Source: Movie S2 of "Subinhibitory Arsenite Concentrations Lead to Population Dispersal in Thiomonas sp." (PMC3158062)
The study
The authors grow biofilms of Thiomonas sp. CB2, a bacterium isolated from arsenic-rich acid mine drainage water at Carnoulès (France), with or without arsenite, As(III), at concentrations below the 10 mM that inhibits growth. They use confocal microscopy to compare how the biofilms form and develop.

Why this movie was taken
It is a live time series of a 7-day-old biofilm grown with 2.67 mM As(III) in a polystyrene dish, without flow, at 30°C, with the medium renewed daily. Biofilms were gently rinsed before staining to remove loosely attached cells. Cells are stained with SYTO9 (green), a membrane-permeable nucleic acid dye used to show total cells; no dead-cell or matrix stain is mentioned for this movie. Single panel, 37 confocal images 1.63 s apart, about 1 min in all. Scale bar 10 µm. There is no untreated control in this file.

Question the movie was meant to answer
What do the bacteria in and around an older arsenite-exposed biofilm do over about a minute: do any change position, and if so where and how?

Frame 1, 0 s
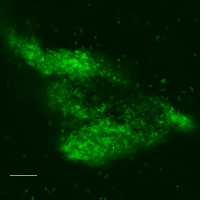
The system is a mature biofilm of *Thiomonas* sp. CB2, a rod-shaped bacterium from arsenic-rich mine water. In biofilms generally, cells attach to a surface, multiply and bind themselves together with a secreted matrix, and some later swim away to colonise elsewhere. *Thiomonas* strains are known from other work to oxidise arsenite to the less toxic arsenate and to pump arsenic out, so cells at this sub-inhibitory dose can be expected to stay active. The movie asks whether, after seven days of exposure, cells are held in place or moving, and where.

SYTO9 marks nucleic acids, so it shows where cells are, but not whether they are alive, and the matrix is unseen. The cells have built dense lobes, packed so tightly that individuals blur together. Between the lobes lies a sparser interior where single cells can be picked out; it could be a cavity, a cell-poor matrix region, or simply where this optical section misses denser layers. Outside, scattered single rods about 1–2 µm long and a few small clumps lie around the aggregate. Having been imaged after rinsing, they may be attached to the dish or may have left the biofilm since. One frame cannot separate swimming, Brownian jiggling and immobility.

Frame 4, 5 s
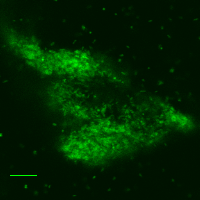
The biofilm now separates into two main populations: cells locked in the dense lobes and free cells in the liquid around them. Cells in the lobes keep the same outlines and fine texture throughout, as expected if a matrix and close packing hold them. That stability also rules out stage drift as the cause of movement elsewhere. The surrounding rods change position, orientation or focus within each 1.6 s step, so most are suspended rather than attached to the dish.

About half of the free cells reappear within 2.5 µm in the next image, with typical steps near 1 µm, as expected for Brownian motion. In one step, from 2 to 3 s, they share a shift of about 0.5 µm, so the liquid itself probably moved slightly. The other half cannot be paired; passive rods leaving a thin optical section would also be lost, but so would swimmers.

A few cells appear or sharpen within the sparse interior, so parts of it are probably fluid-filled. Along the lower lobe's inner edge, facing that interior, a small tuft of cells also changes outline at every step, so retention is weaker there than in the lobe. No cell is clearly seen detaching.

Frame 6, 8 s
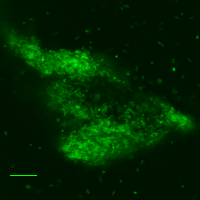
The free cells keep wandering in the liquid while the dense-lobe cells stay fixed. At the thin inner tip of the upper lobe, two cells hold their places, while a rod 2–3 µm from them turns and shifts by about 1 µm per step, then probably shows as a dot a further 1–1.5 µm outward. It was probably a passing or loosely held neighbour. Its origin was not seen, so this is not a demonstrated detachment.

Outside, the two small clumps move about 1 µm per step and partly double back, and a cell pair turns while barely changing place. Reversal and tumbling without net progress fit Brownian motion.

The boundary between held and mobile cells is sharp on the lobes' outer faces but not on the inside. Cells along the lower lobe's inner edge keep changing outline, more than anything in the dense lobes. In the sparse interior, one sharp cell blurs, probably leaving the focal plane, which supports fluid-filled space there.

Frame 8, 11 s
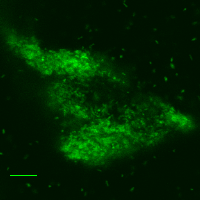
Most free cells that can be followed are being jostled by the liquid rather than swimming. Both small clumps and several rods right of the aggregate shift by about 1–2 µm per step. One clump, one rod and a bright cell near them partly reverse course, while the other clump drifts the same way twice. For unpropelled 1–2 µm cells, diffusion alone should give roughly 1–1.5 µm per step. Some bodies move alike in the first step, but averaged over about 40 paired cells no common shift exceeds chance, so no overall current is needed. Fast swimmers would cover tens of micrometres per step and go unmatched.

One clump and a neighbouring rod nearly touch, then separate, so closeness alone does not bind them. At the upper lobe's tip, the two anchored cells again stay put while a rod beside them turns; a rod then appears about 2 µm away, perhaps the same cell.

The lobes otherwise hold. Along the lower lobe's inner edge, around one bright cell, the small neighbouring cells change outline again, hinting at loose cells beside a small pocket.

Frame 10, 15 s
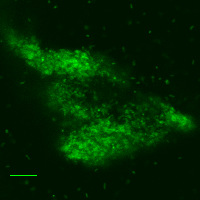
The biofilm keeps its lobe cells fixed while the free cells around it drift, turn and cross the focal plane. The left-hand clump, the clump nearer the right-hand lobe and some single rods shift about 1–2 µm the same way in one step, then part, the left clump reversing. Other rods at the same moment stay put or move the opposite way. Across about 40 paired cells the mean shift is under 0.2 µm, within chance, so individual Brownian wandering explains this without a general current.

The other tracked clump blurs and is lost, most simply by moving out of focus rather than breaking up.

At the upper lobe's tip, the two anchored cells hold again as the rod beside them fades. More cells are now sharp in the gap between this tip and the right-hand lobe. One, probably the same cell throughout, moves about 3 µm outward there, so the interior may be open to the surrounding liquid.

The cells around the bright one on the lower lobe's inner edge change outline again, supporting loose packing there.

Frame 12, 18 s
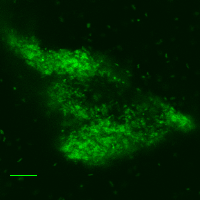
The dense lobes stay locked while the free cells wander independently, so this interval favours Brownian jostling over a shared current. Left of the biofilm, the small clump drifts about 1 µm per step outward, twice the same way, and a rod below it moves similarly while turning; a rod beside the clump does not follow. Beneath the lower lobe, neighbouring rods move apart in opposite directions.

A clump beyond the upper lobe dims, then sharpens within about 1 µm of where it was. It probably bobbed through the focal plane intact. The clump nearer the right-hand lobe blurs and is lost, probably the same way.

Near the upper lobe's tip, a likely single cell appears as a rod, then a bright dot, then a rod at a new tilt, shifting only about 1 µm overall. It was probably tumbling end-on, either free or loosely tethered. The two anchored cells nearby hold again.

The bright cell on the lower lobe's inner edge stays in place while its neighbours change outline, consistent with a held cell beside loose ones. No clear detachment or directed swimming is visible.

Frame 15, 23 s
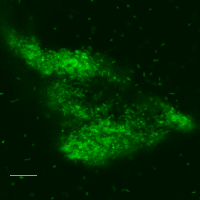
The locked and mobile populations persist, and the free cells still behave mainly like particles buffeted by liquid. Just above the upper lobe's tip, the tumbling rod noted earlier shrinks to a dot, then lengthens at a new tilt while edging about 1 µm per step, ending nearer the lobe. It is therefore probably free, not tethered, and it does not visibly attach.

Farther out, a likely single rod takes three steps of roughly 1.2 µm the opposite way. It is slow for flagellar swimming, and the free cells as a group show no common shift, so this run is probably chance; faster cells would still escape tracking. The clump beyond the upper lobe shifts, sharpens and dims again, supporting repeated passage through the focal plane.

At the tip, the brightest anchored cell holds. A cell 3–4 µm beyond it loses sharpness but stays within about 0.5 µm of its place, so it probably tilted or sank slightly rather than left; a separate rod sharpens farther out beside it.

On the lower lobe's inner edge, the bright cell gains about a third in brightness without moving, probably by turning or rising into focus.

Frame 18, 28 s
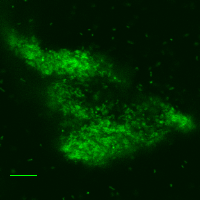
Inside the biofilm, retention is graded, and cells now rearrange in two places. On the lower lobe's inner edge, the tuft of cells facing the sparse interior splits: a dark pocket about 2 µm wide becomes distinct beside the bright held cell, and by 28 s the tuft's outer part forms a separate, brighter body. Farther along, in the sparser part of the lower lobe toward the right-hand lobe, a two-part body becomes one compact bright spot at 24 s and stays so at 28 s; a rod may have turned end-on, or one of two cells left. Cells in the dense lobes stay locked. A thinner or more fluid matrix at these sparse margins is probable but unseen.

At the upper lobe's tip, the brightest anchored cell holds and the outer cell of its row is faint. A rod 5–6 µm from the brightest shifts slightly, dims and is gone by 26 s, more like a passing cell than a detachment. The rod that had neared this lobe probably lies blurred against its surface by 26–28 s, which is contact rather than proven attachment.

Beyond the tip, a likely single rod turns end-on to a bright dot, lengthens at the opposite tilt, then dims, shifting only about 1 µm or less per step. That fits Brownian tumbling.

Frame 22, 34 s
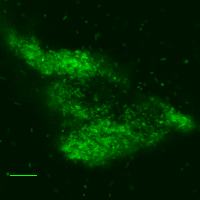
The lobes hold while the free cells keep wandering, and one can be followed through the whole interval. Beyond the upper lobe's tip, a likely single rod takes four steps of about 1.3–1.9 µm, changing tilt and turning back partway, with a net shift of only about 2.5 µm. That fits Brownian motion. Nearby, a bright, probably end-on cell seems to move about 2–3 µm per step the other way from 31 s, but it has close neighbours and could be a mismatch, so it does not establish swimming.

Between the tip and the right-hand lobe, three or four cells are sharp within about 2 µm of each other by 33–34 s, where a blurred pair lay at 28 s. They may be a loose clump turning into focus or a chance gathering.

In the sparser part of the lower lobe nearby, a likely single cell comes into focus at 31 s about 3–3.5 µm from a fixed cell and edges to within about 2.6 µm of it by 34 s. The compact spot formed at 24 s stays put.

At the tip, the brightest anchored cell has not moved. The outer cell of its row, faint at 28–29 s, sharpens again at 31 s within about 0.7 µm of its earlier place, so it was held and had only dimmed.

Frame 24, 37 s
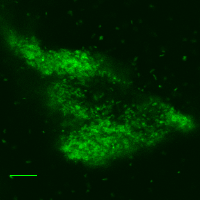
A loose cell inside the biofilm appears to settle beside a fixed one. In the sparser part of the lower lobe, the cell that came into focus at 31 s lies about 2.6 µm from a fixed cell at 34 s, 1.4 µm at 36 s, and the two touch as one short body at 37 s. Contact alone or unseen matrix could hold it, and whether it stays is not yet known. This is a local change of place within the biofilm, not arrival from outside.

In the gap between the upper lobe's tip and the right-hand lobe, two cells of the small group seen at 34 s stay about 1.2 µm apart and shift by less than 0.5 µm per step. A third, dimmer cell remains close, while a fourth is lost or moves away. The pair may be loosely joined, although two steps cannot settle it.

Just outside, a rod shifts about 1.5 µm and then turns slightly back while its neighbours move other ways, which fits Brownian motion. The lobes hold. At the upper lobe's tip, the brightest anchored cell keeps its place while a cell about 6 µm farther out comes into focus.

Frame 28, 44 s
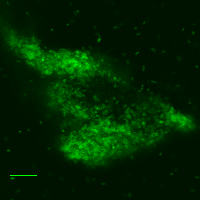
Two places now suggest that cells can be held together outside the dense lobes. In the sparser part of the lower lobe, the cell that moved up to a fixed neighbour at 36–37 s is still beside it at 44 s, turning slightly with little change of place, so it has probably lodged there.

In the gap between the upper lobe's tip and the right-hand lobe, the pair noted earlier stays within about 1 µm of its starting place, and a third cell keeps within roughly 2 µm of it. By 44 s the pair has tilted and the third cell has closed in, so they probably form a loose clump, joined by contact or unseen matrix, and possibly tethered.

Their neighbours behave differently. A nearby rod takes steps of 1–2 µm while the rod beside it wanders and turns. The clump beyond the upper lobe moves about 1 µm and comes back. Averaged over about 40 paired free cells, no shift exceeds 0.2 µm, so Brownian motion suffices.

The brightest anchored tip cell and the lobes hold. No cell visibly detaches or swims.

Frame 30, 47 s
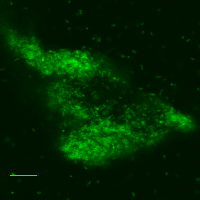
The free cells wander individually. Beyond the upper lobe's tip, several neighbouring rods move about 1–2 µm toward the upper lobe in the first step; by 47 s one has nearly stopped and others go different ways. The alignment is local, because some 40 paired cells across the field average a shift of only about 0.1 µm in each step. That favours chance or a very local eddy over a push on the whole liquid.

The small clump in the gap shifts about 0.6 µm in the first step, so it was probably not tethered. At 47 s only one cell is sharp there. The others may have dispersed, or turned or sunk out of focus, so the reading of cells held together in this gap now has weaker support.

The cell that lodged in the sparser part of the lower lobe stays beside its fixed neighbour. Closer to the right-hand lobe, another cell sharpens at 47 s where a faint one lay at 44 s.

The brightest tip cell and one about 4 µm farther out both hold, while a cell about 3 µm away on the interior side fades, leaving that spot or the focal plane. The lobes stay locked, and no detachment or swimming is demonstrated.

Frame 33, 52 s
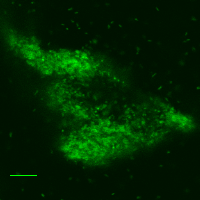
Retention appears in several places outside the dense lobes. A single cell about 1–2 µm off the lower lobe's inner-left edge holds its position through every step, so it is probably attached to the dish or held by unseen matrix. A blurred body in the sparse interior also stays put, so the interior probably contains held cells as well as fluid. In the sparser part of the lower lobe, the lodged cell remains beside its fixed neighbour, and the cell near the right-hand lobe that sharpened at 47 s keeps its place within about 0.5 µm. At the upper lobe's tip, three cells in a row keep their spacing and all come into sharp focus by 52 s.

The free cells still behave like jostled particles. Beyond the tip, two rods first shift roughly 2 µm the same way, away from the right-hand lobe, then diverge and partly reverse. The clump above the upper lobe moves about 1 µm in another direction at that moment, against a uniform current.

The last sharp cell of the loose group in the gap is lost by 49 s and none clearly returns, further weakening the case for a held clump. No detachment or swimming is demonstrated.

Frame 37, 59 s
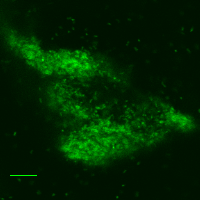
The biofilm ends the minute with its dense-lobe cells still locked, while its sparse interior combines held and loose cells. A blurred body there stays in place, but below the upper lobe's tip a likely single rod turns steeply between 55 and 59 s, shifting under 1 µm per step. Another rod moves about 1.3 µm, then only 0.5 µm. Brownian motion in fluid pockets fits both. In the sparser part of the lower lobe, the cell that joined a fixed neighbour at 36–37 s is still beside it, after 22 s. The pocket on the lower lobe's inner edge remains open next to the bright held cell.

At the tip, the brightest cell holds. The outermost of the three-cell row is sharp until 57 s and faint at 59 s; it faded at 26–29 s and came back in the same place, so this is more likely a dip out of focus than departure. The lone cell beside the lower lobe remains fixed.

Outside, a rod near the gap rotates from 55 s while shifting about 1 µm or less per step, and the left clump wanders about 1 µm per step toward the biofilm. Across the minute, jostling explains the trackable movement. Swimming and dispersal remain possible but undemonstrated, and without a control none of this can be attributed to arsenite.

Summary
This mature *Thiomonas* biofilm holds most of its cells in dense lobes while other cells move in and around it. From 0 to 59 s the lobes keep the same outline and fine texture, as expected if close packing and an unseen matrix immobilise the cells. In the surrounding liquid, about half of the rods reappear within 2.5 µm after each 1.6 s step, typically about 1 µm away. Successive steps are uncorrelated, which fits Brownian motion. Only once, at 2–3 s, do the free cells share a clear shift (about 0.5 µm), so any flow is weak. The number of free cells in focus does not rise.

Retention is graded. Along the lower lobe's inner edge, a tuft of cells shifts from the start, and a pocket about 2 µm wide becomes distinct there by 24–28 s and stays open. In the sparser part of that lobe, a two-part body becomes one compact spot at 24 s, and a loose cell moves up to a fixed neighbour at 34–37 s and stays to 59 s. Cells at the upper lobe's tip mostly hold, although one dims and returns in place.

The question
Largely answered for where, less for how. Cells change position in the liquid, in the sparse interior and along its margins; cells in the dense lobes do not. The fixed lobes rule out stage drift.

The rods that can be paired look passively jostled. Losing the other half each step is roughly what diffusion out of an optical section about 2 µm deep would give (the depth is assumed), so swimmers are not required, but a minority could be missed. In other work CB2 made a flagellum yet did not spread in soft agar, with or without arsenite (PMC5481541). The authors call cells in the voids of a younger, 72-h arsenite-exposed biofilm swimming, yet those too move about 2 µm per image, so step size alone cannot decide. No cell is clearly seen leaving the biofilm or joining it from outside; dispersal, reported for this strain under arsenite (PMC5481541), may already have happened but is not shown here. SYTO9 does not report viability, and without an untreated control nothing can be attributed to arsenite.

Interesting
1. Loose cells and an opening pocket occupy the biofilm's inner side. Over the minute the texture there changes almost completely, while the dense lobes hardly change. In *Pseudomonas*, dispersing cells leave central voids (PMC10746223); this could be similar. Mobility: confident; dispersal: speculative. Test with z-stacks, matrix staining, imaging over hours and an untreated control.

2. A loose cell came to rest beside a fixed one inside the sparse part of the lower lobe and stayed at least 22 s. The biofilm may recapture its own mobile cells. Event: fairly confident; adhesion as the cause: unknown. Test with matrix stains and gentle flow.

3. A lone cell beside the lower lobe stayed put throughout while nearby rods wandered, so it is probably attached to the dish or held by thin matrix. Holding still: confident; cause: unknown. Tracking at 20 or more frames per second, against killed cells, non-flagellated mutants and similar-sized beads, would separate swimming from jostling among the free rods.

